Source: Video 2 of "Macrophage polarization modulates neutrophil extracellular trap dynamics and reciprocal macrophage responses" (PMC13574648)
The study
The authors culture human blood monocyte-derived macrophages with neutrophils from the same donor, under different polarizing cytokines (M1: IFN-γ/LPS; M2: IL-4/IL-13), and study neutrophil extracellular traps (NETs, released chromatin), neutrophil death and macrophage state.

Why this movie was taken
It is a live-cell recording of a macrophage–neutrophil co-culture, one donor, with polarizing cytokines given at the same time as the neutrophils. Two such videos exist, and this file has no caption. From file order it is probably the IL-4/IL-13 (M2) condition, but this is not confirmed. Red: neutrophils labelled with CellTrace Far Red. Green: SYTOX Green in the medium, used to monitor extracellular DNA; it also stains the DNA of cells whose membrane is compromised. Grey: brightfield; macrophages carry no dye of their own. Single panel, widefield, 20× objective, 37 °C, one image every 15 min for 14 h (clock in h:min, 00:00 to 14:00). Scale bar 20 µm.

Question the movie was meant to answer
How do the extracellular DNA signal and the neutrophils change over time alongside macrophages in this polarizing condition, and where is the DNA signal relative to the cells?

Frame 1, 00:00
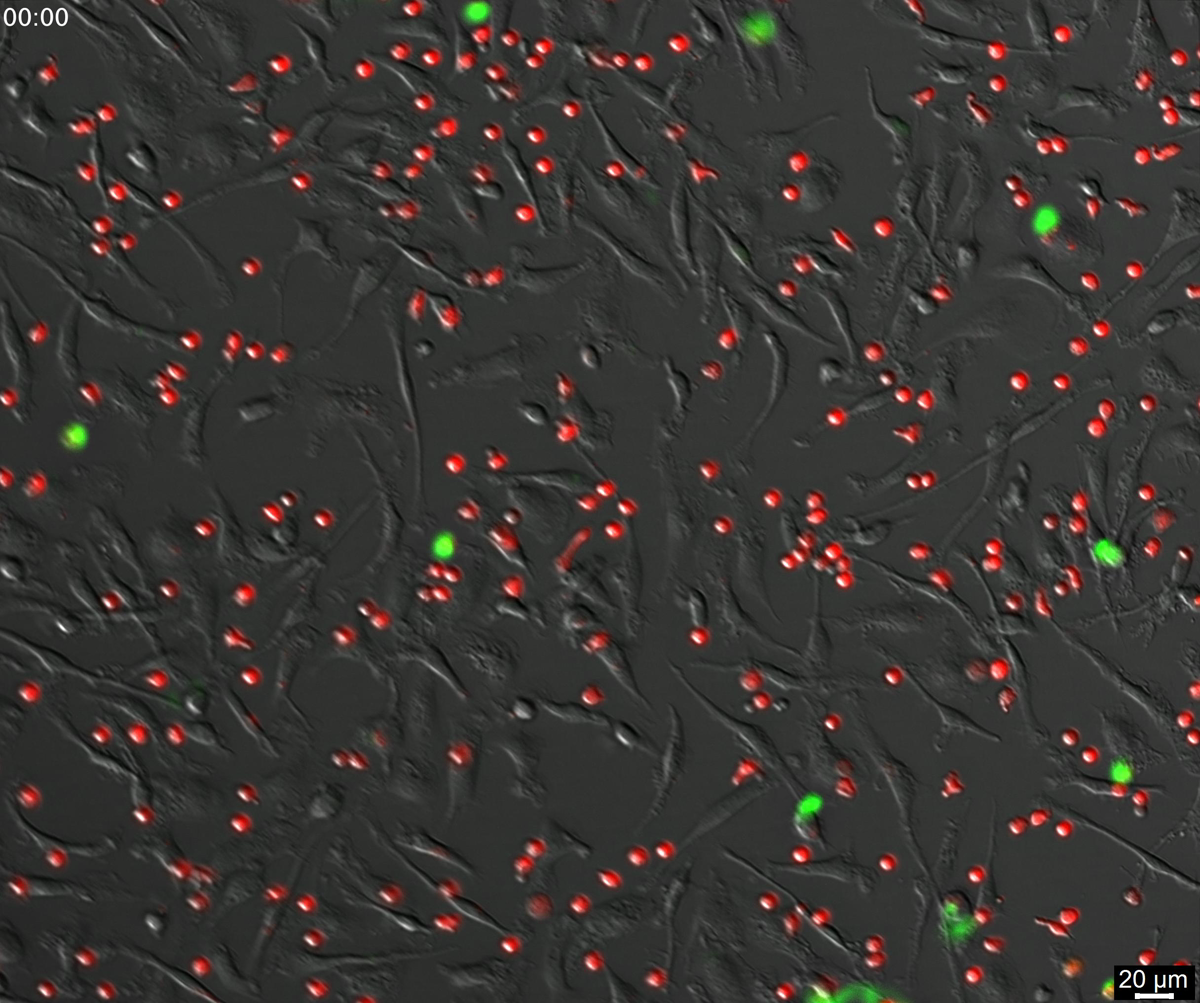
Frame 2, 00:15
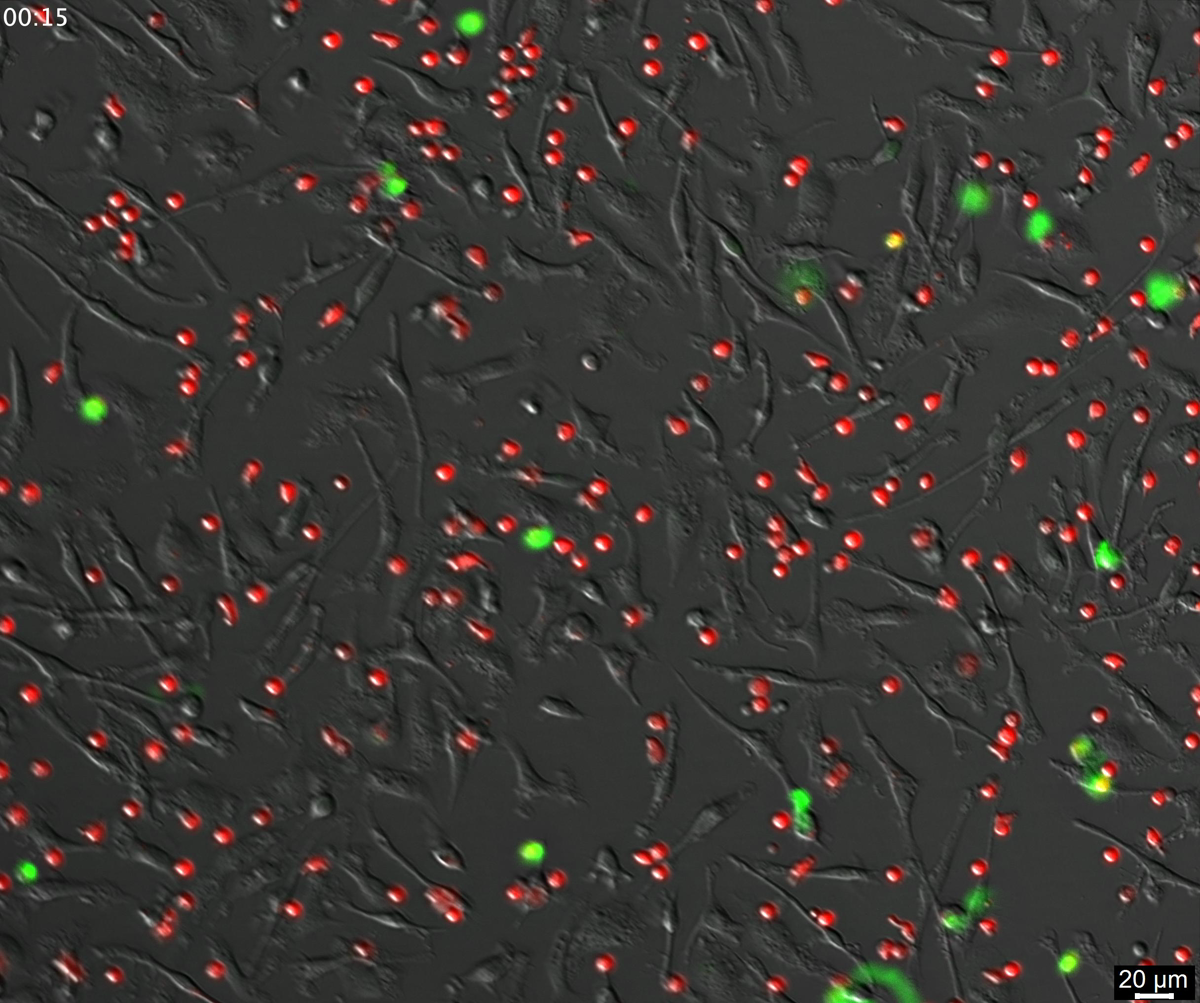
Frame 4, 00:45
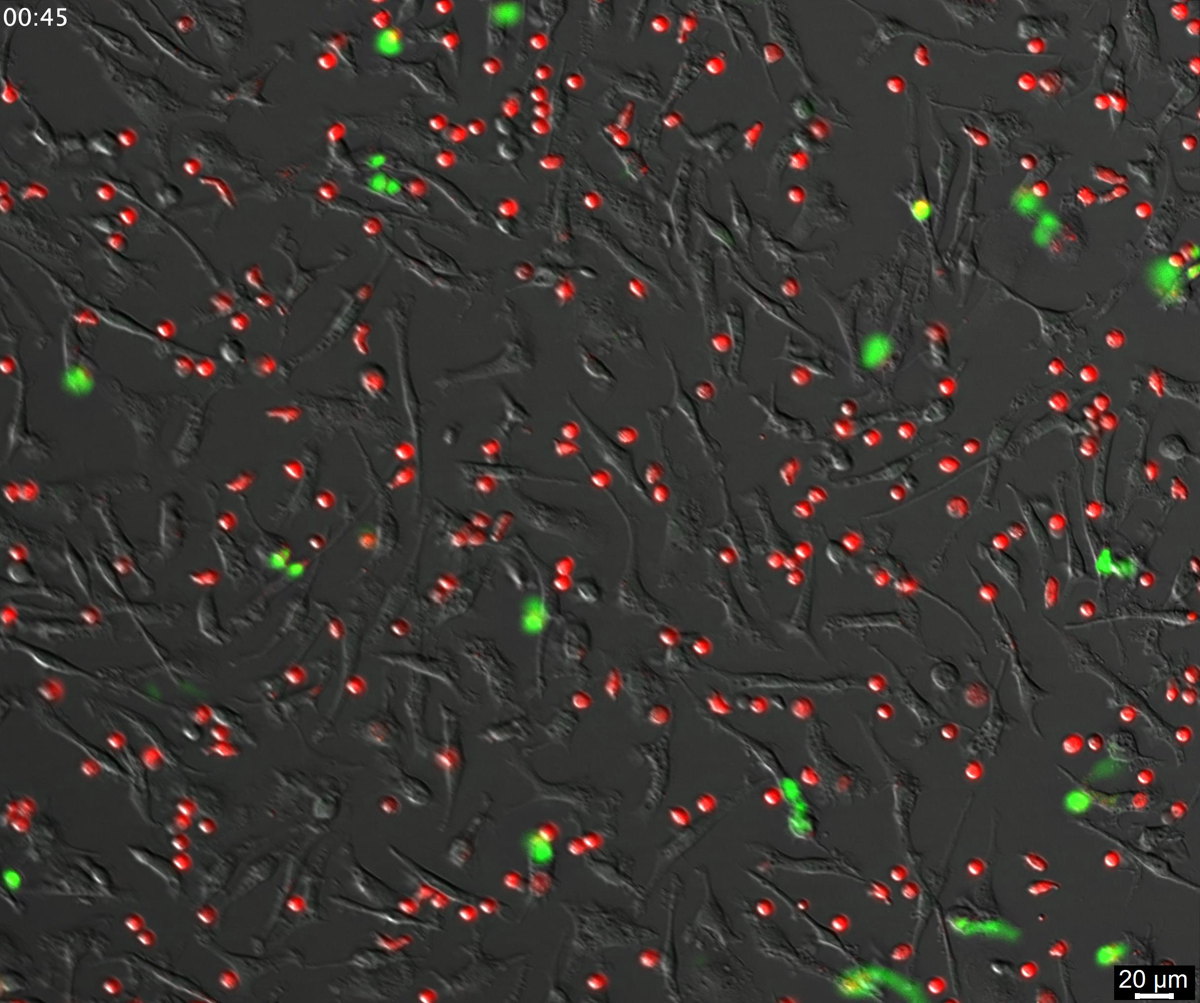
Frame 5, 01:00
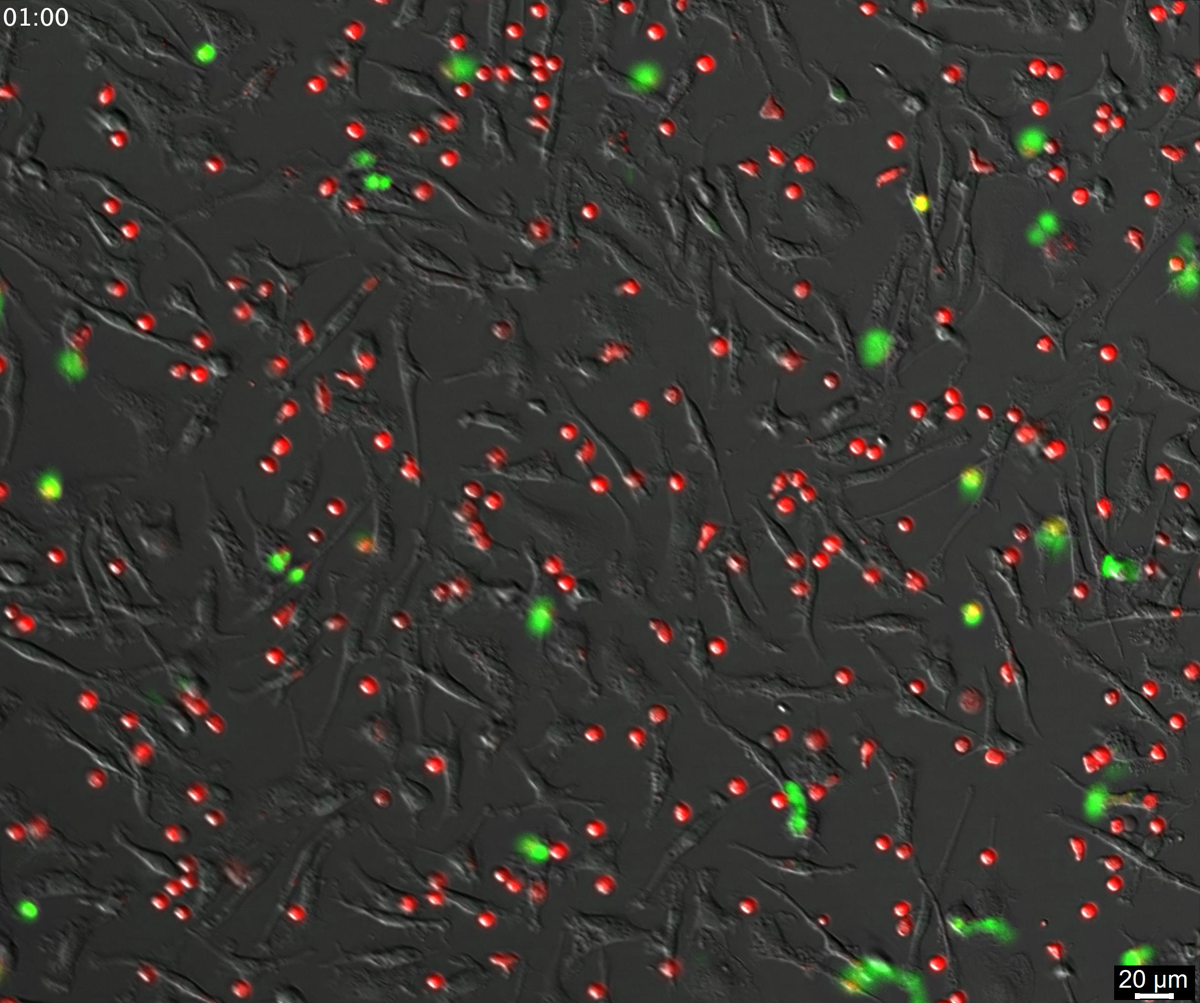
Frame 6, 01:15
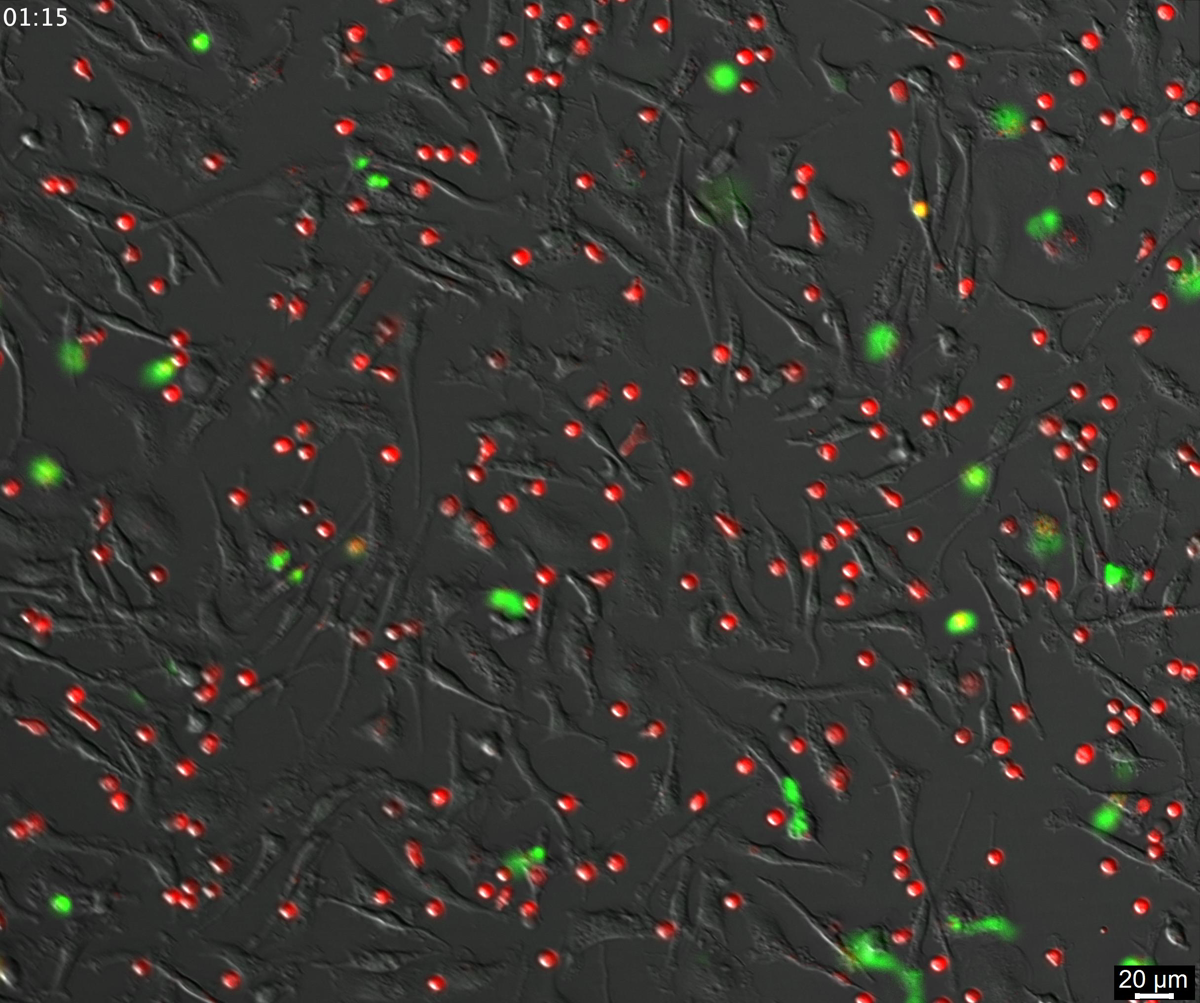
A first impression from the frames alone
Two clearance speeds: old CellTrace-poor DNA on macrophages lasts many hours, while freshly leaky corpses dim in 1-2 h. Seen: both DNA bodies are present at 00:00 and stay on macrophages. The tip clump splits into two lumps, shrinks, and ends as a small spot in a spindle, still visible around 10:15. The right-hand body follows a similar slow course. Doubly labelled corpses held by macrophages lose most SYTOX in 1-2 h. Contact alone therefore does not set the rate, and the summary's simple held-versus-free rule is incomplete. Inference: the slow bodies could be compacted or DNase-resistant chromatin, dead macrophage nuclei, material stuck outside the cell, or cargo in a macrophage with poor nuclease activity. Starting brightness and saturation could exaggerate the difference.

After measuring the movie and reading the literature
DNA lumps lacking cell dye fade more slowly
In this film and its companion, dead-cell DNA that has lost the neutrophil dye fades more slowly at first than DNA in freshly dead, still-dyed neutrophils, but the two groups overlap and do not form two separate disposal speeds; why they differ was not tested.

Not testable here: whether the DNA is inside the macrophage, whether it resists DNase, and its true brightness where the display clips. No cause is therefore established.

Human macrophages share this dish with red-labelled neutrophils, and a membrane-impermeant green dye marks exposed DNA. The first reader saw two green bodies, nearly free of neutrophil dye, that lasted for hours on macrophages while doubly labelled corpses dimmed in one or two, and proposed two clearance speeds.

Both bodies are real. Clump A is present at a macrophage tip in the first frame, is stretched and split by frame 8, and one lobe moves into a spindle-shaped cell between frames 16 and 26, leaving a trace past 10 h. Body B behaves similarly, although its track is unclean after frame 27. Doubly labelled corpses drop fast at first; corpse 37 falls from 56 to 14 units in five frames.

The slower early fading generalises. Among tracked bodies, the bright area halves in 2.0 h when neutrophil dye is low (17 of 18 measurable) and 0.5 h when high (18 of 19; p=0.0016); in the other movie 1.5 against 0.75 h (20 of 25 and 18 of 19; p=0.047). These counts pool held and free bodies. Clipping is similar in both groups and did not predict half-time.

Two distinct speeds are not shown. In matched, largely unclipped windows low-dye bodies are still slower, but not significantly (1.25 against 0.75 h, p=0.10; other movie p=0.31). Three doubly labelled corpses remain visible for eight or nine hours, and one, number 130, is as slow as A. Evidence on the reader's side must be stated: in hand-chosen later windows all four low-dye items (3.2-3.7 h) were slower than all eight corpses (0.37-3.1 h), so a real late difference remains possible.

A and B hold bright for about three hours before halving in 1.4-1.5 h. That looks like delayed uptake, but a lag of two hours or more occurred in only 2 of 17 low-dye bodies here and 3 of 24 in the other movie.

My preferred, inferred reading is one continuum: fresh corpses show rapid release and digestion, and dye-poor remnants are already past it. Some corpses do resolve from yellow into separate green and red parts. The reader's narrower point, that contact alone does not set the rate, stands. The authors mention processing without quantifying it. Stage-dependent loss of corpse DNA is known; the key NET-clearance papers by Haider and Fadeel were not opened. Interest is low.

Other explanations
1. Compacted or DNase-resistant chromatin, or slow macrophages (first reader). For: late medians are slower in both movies and 4 of 4 hand-picked low-red items are slower than 8 of 8 high-red. Against: late differences not significant (p=0.10-0.31); A and B halve in 1.4-1.5 h once falling; corpse 130 as slow in the matched window. About 25%.
2. Delayed uptake: same process, late start. For: A, its second lobe and B turn down at f11-14, near when B becomes seated in a spindle and shortly before A moves into one. Against: a lag of 2 h or more was seen in only 2 of 17 low-red bodies here and 3 of 24 in Video1; uptake itself not testable; the shared turning time could be de-saturation. About 15%. My earlier draft preferred this; the count does not support it as general.
3. Saturation and starting amount create the difference. For: 100-190 clipped pixels in A and B. Against: fresh corpses similarly clipped; no correlation of half-time with saturation (rho -0.11); bright area gives the same result. About 10% as the main cause.
4. Dead or leaky macrophage nucleus. For: B is nucleus-sized, mid-spindle. Against: A is first shared at a tip and the carriers keep moving. About 5%.
5. Replacement by new material. A followed at each frame f9-28 with no merging corpse; B not clean after f27.

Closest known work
Nearest opened: PMC4047901 (passages). Late-apoptotic Jurkat cells lose DNA by serum DNase I from 45 min on, while primary necrotic cells show no such loss over hours. Same: DNA loss depends on the kind or stage of corpse. Differs: flow cytometry, no phagocyte. Left as new here: only per-body SYTOX decay against CellTrace content in a live neutrophil-macrophage culture.
PMC13649258 (passages): macrophages digest biofilm DNA by contact in 20-30 min via DNaseX; not corpses.
PMC10002918 (review, passages): cites Haider and Farrera & Fadeel for DNase pre-processing then lysosomal NET breakdown.
PMC7977263 (passages): uptake of SYTOX Green-labelled NETs at 6 h; no decay curves found.
PMC13657913, PMC12542999 (passages): subset uptake and macrophage DNases; no single-body kinetics found.
Haider 2020, Lazzaretto & Fadeel 2019, Farrera & Fadeel 2013 and Nakazawa were seen only as citations.

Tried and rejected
- My first-draft claim 'later, not slower': withdrawn. A lag of 2 h or more occurs in 5 of 41 low-red bodies over both movies, and 4 of 4 hand-picked low-red items had slower late windows than 8 of 8 high-red.
- Two separate decay classes: not shown; curves are multi-phase and overlap.
- Saturation as sole cause: not supported, but raw data are needed.
- Stage drift: at most 4 px between frames.
- Photobleaching: not separately measured; bodies in one field fade at different times.
- Identity swaps (B after f27, 142 at f35, Video1 tracks 46 and 165) were not used as biology but remain in the pooled automatic statistics, some of which include near-zero times from track ends.

